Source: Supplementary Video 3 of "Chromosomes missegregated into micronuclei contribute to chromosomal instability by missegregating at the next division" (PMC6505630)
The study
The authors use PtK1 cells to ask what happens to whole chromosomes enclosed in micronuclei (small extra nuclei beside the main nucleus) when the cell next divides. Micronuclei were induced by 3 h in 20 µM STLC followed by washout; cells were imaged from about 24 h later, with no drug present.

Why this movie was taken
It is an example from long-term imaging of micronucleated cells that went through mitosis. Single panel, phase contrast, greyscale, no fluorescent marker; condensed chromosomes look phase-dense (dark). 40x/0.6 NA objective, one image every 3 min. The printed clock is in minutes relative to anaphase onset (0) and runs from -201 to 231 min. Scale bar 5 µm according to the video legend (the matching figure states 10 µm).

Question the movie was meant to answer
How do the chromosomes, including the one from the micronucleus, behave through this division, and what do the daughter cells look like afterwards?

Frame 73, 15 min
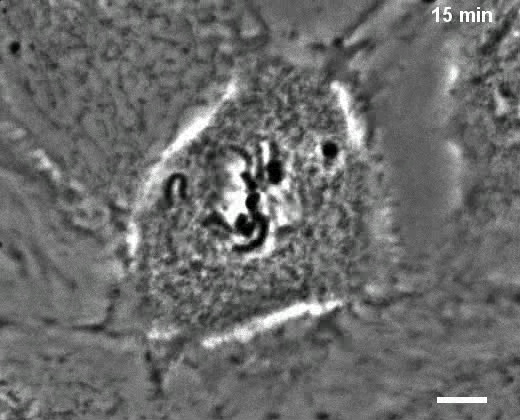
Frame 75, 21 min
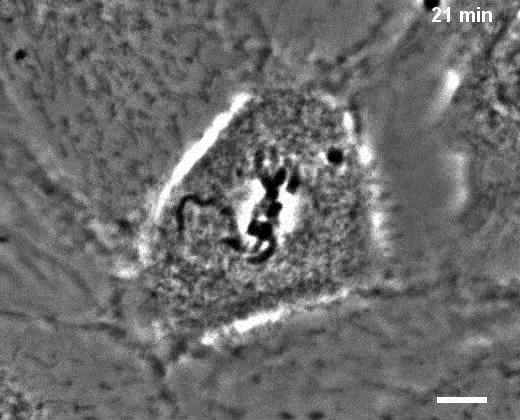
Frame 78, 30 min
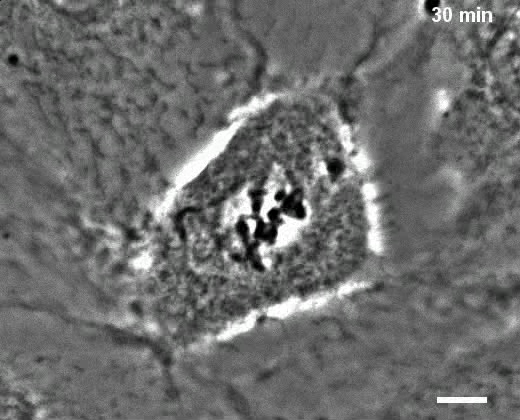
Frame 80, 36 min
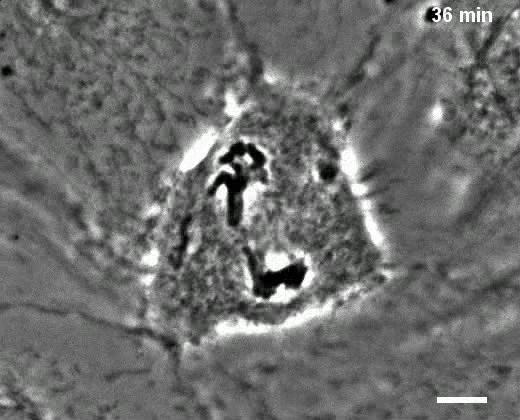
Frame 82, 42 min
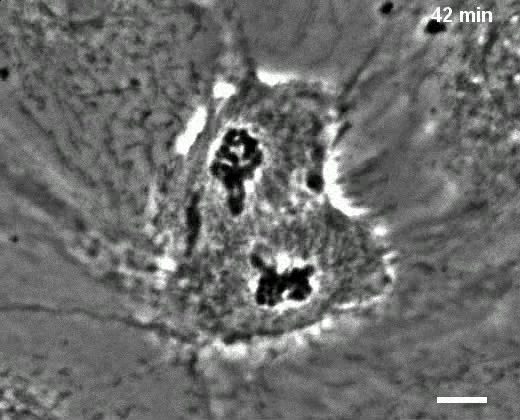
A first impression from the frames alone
The stray stays almost fixed while the spindle turns away from it, so its equatorial position in anaphase may come from geometry rather than lagging. At 15-21 min the plate is roughly upright and the stray lies beyond one inferred pole. By 36-42 min the chromosome sets lie one above the other, so the spindle axis has turned by well over 45°. The stray keeps nearly the same place near the cell margin throughout. It therefore becomes 'equatorial' because the pole moves away, not because it entered the midzone. A chromosome firmly attached to the spindle should have turned with it, so this argues for mechanical uncoupling. The stray ends in the daughter formed by the pole it first lay beyond, so inheritance may have been set by its early polar position plus the rotation, not by the furrow alone. The poles and microtubules are not visible, so this is partly inference.

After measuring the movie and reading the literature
Spindle turns while a stray chromosome stays behind
In one dividing cell the spindle, the machinery that separates chromosomes, turned by about 60 degrees as the chromosomes parted, and a chromosome left outside it did not turn with it, so it ended up beside the middle of the spindle instead of beyond one end.

One PtK1 cell with a micronucleus enters mitosis, and one chromosome, presumably the micronuclear one, is left outside the spindle near the left margin. Does its 'equatorial' anaphase position reflect lagging, or a spindle that turned while it stayed behind?

What cannot be tested comes first. Poles, microtubules and kinetochores are invisible, and there is one cell. So the cause of the turn, the attachment state and any rule for inheritance are untested.

What is seen: the plate gives a near-horizontal axis, mostly 165-180 degrees, from 15 to 27 min; the separated sets give 110-113 degrees from 33 to 42 min. The turn is about 55-70 degrees, mostly around anaphase onset, which is at 30-33 min and not at the printed zero. A bead in the cytoplasm shifts from 29 to 37 degrees before the turn, in the opposite sense, then stays at 36-39. In two other movies the plate-to-anaphase change is only about 10-13 degrees, leaving out two unreliable frames of Video 7.

The stray did not co-rotate. Its direction went from 172-186 to 188-192 degrees. Co-rotation would have put it 28 px left and 65 px above centre; it was 74 px left and 11 px below. It went from about 70 px beyond the plate to about 15 px from the equator, yet 62-81 px to the side. It therefore came to lie beside the midzone, not in it.

Against the reader's wording: 'almost fixed' is too strong. During the turn the stray moved 26 px while the bead moved 4, and it straightened from an arch, with a limb toward the plate, into a rod 34-38 degrees off the spindle axis. Some contact with the spindle is not excluded. The upper set looks partly end-on, so there is some tilt. The only other never-aligned case I could see, Fig 4C, shows no large turn. Thus 1 of 2 such cells shows it, and generality is not supported.

If the left pole became the upper one, the stray stayed with the pole it first lay beyond. Fig 4C agrees on side, but two cells cannot separate starting side from furrow position.

The paper shows these frames in Fig 3A and calls the chromosome never aligned, then lagging near the equator; I found no mention of the turn. Poor attachment of micronuclear chromosomes (PMC6051344), sheathed chromosomes outside the spindle (PMC9066052) and risk behind poles (PMC13258745) are known. What is left is a caution from one cell: equatorial position need not mean lagging on the spindle.

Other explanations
1. Classical lagging (merotelic) sisters in the midzone, the legend's wording. For: the stray is near the equator in anaphase; the rod may be two chromatids. Against: never on the plate, 62-81 px off the axis at 33-42 min, rod 34-38 deg off the axis. About 12%.

2. Weak or one-sided attachment, or contact, with the stray pushed during the turn. For: the arch limb and the 26-px shift with straightening at 30-33 min. Against: a firm link to the left pole predicts motion upward; it moved down-left. About 25%, compatible with the geometric explanation.

3. The turn is only apparent (out-of-plane tilt, trailing arms). For: the upper set looks ring-like, so some tilt is likely. Against: 110-113 deg in four successive frames, and the furrow cuts across that axis. About 7% as a full explanation.

4. Whole-cell or stage motion. For: background patches drift by up to about 16 px overall, and the bead angle shifts 29 to 37 deg between 15 and 27 min. Against: that shift is opposite in sense to the spindle turn, and drift at 30-33 min is about 5 px or less. Under 3%.

5. The left pole became the lower set (about 120 deg turn). Would reverse the inheritance reading, not the geometric one. About 10%.

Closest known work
Nearest: PMC6505630 (source; opened in passages): same cell, never aligned, then 'lag near the cell equator'; Fig 4C reports an immobile stray. Left as new: in this one cell the axis turned about 60 deg while the stray did not, so 'equatorial' reflects geometry.

PMC6051344 (opened in passages): RPE-1, 77.3% of photo-switched micronuclear chromatids misaligned, reduced Mad1 and Aurora B, failed attachment proposed. Same kind of uncoupled chromosome; no rotation in the passages read.

PMC9066052 (opened in passages): chromosomes beyond the spindle exclusion zone are sheathed in endomembranes, likely lack microtubule contact, and missegregate. Not micronucleus-derived; no rotation argument in the passages read.

PMC13258745 (opened in passages): chromosomes behind poles interact poorly with the spindle and risk missegregation. Concerns early mitosis.

PMC4169663 (opened in passages): review proposing that anaphase NuMA/dynein activity limits metaphase misorientation. No stray chromosome.

PMC10307639 (abstract only): shattered micronuclear fragments cluster and go to one daughter. Similar outcome, different cause.

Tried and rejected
Printed clock as anaphase time: rejected, anaphase is at 30-33 min. Plate axis at 12 min: discarded, elongation about 1.07. First bead tracker jumped at 30 and 33 min (frames 78-79) and was re-run in a tighter box. Stray area in frame 75 (771 px) includes the extended limb, so its centroid is biased toward the plate. Resolving two stray chromatids: failed, one main component at 33-42 min. Video 7 frames 13-14 not used (elongation below 1.3). Micrometres not given: the legend says 5 um, the figure 10 um. Literature searches (titles and abstracts only) returned no report of a spindle turning past an unattached chromosome.

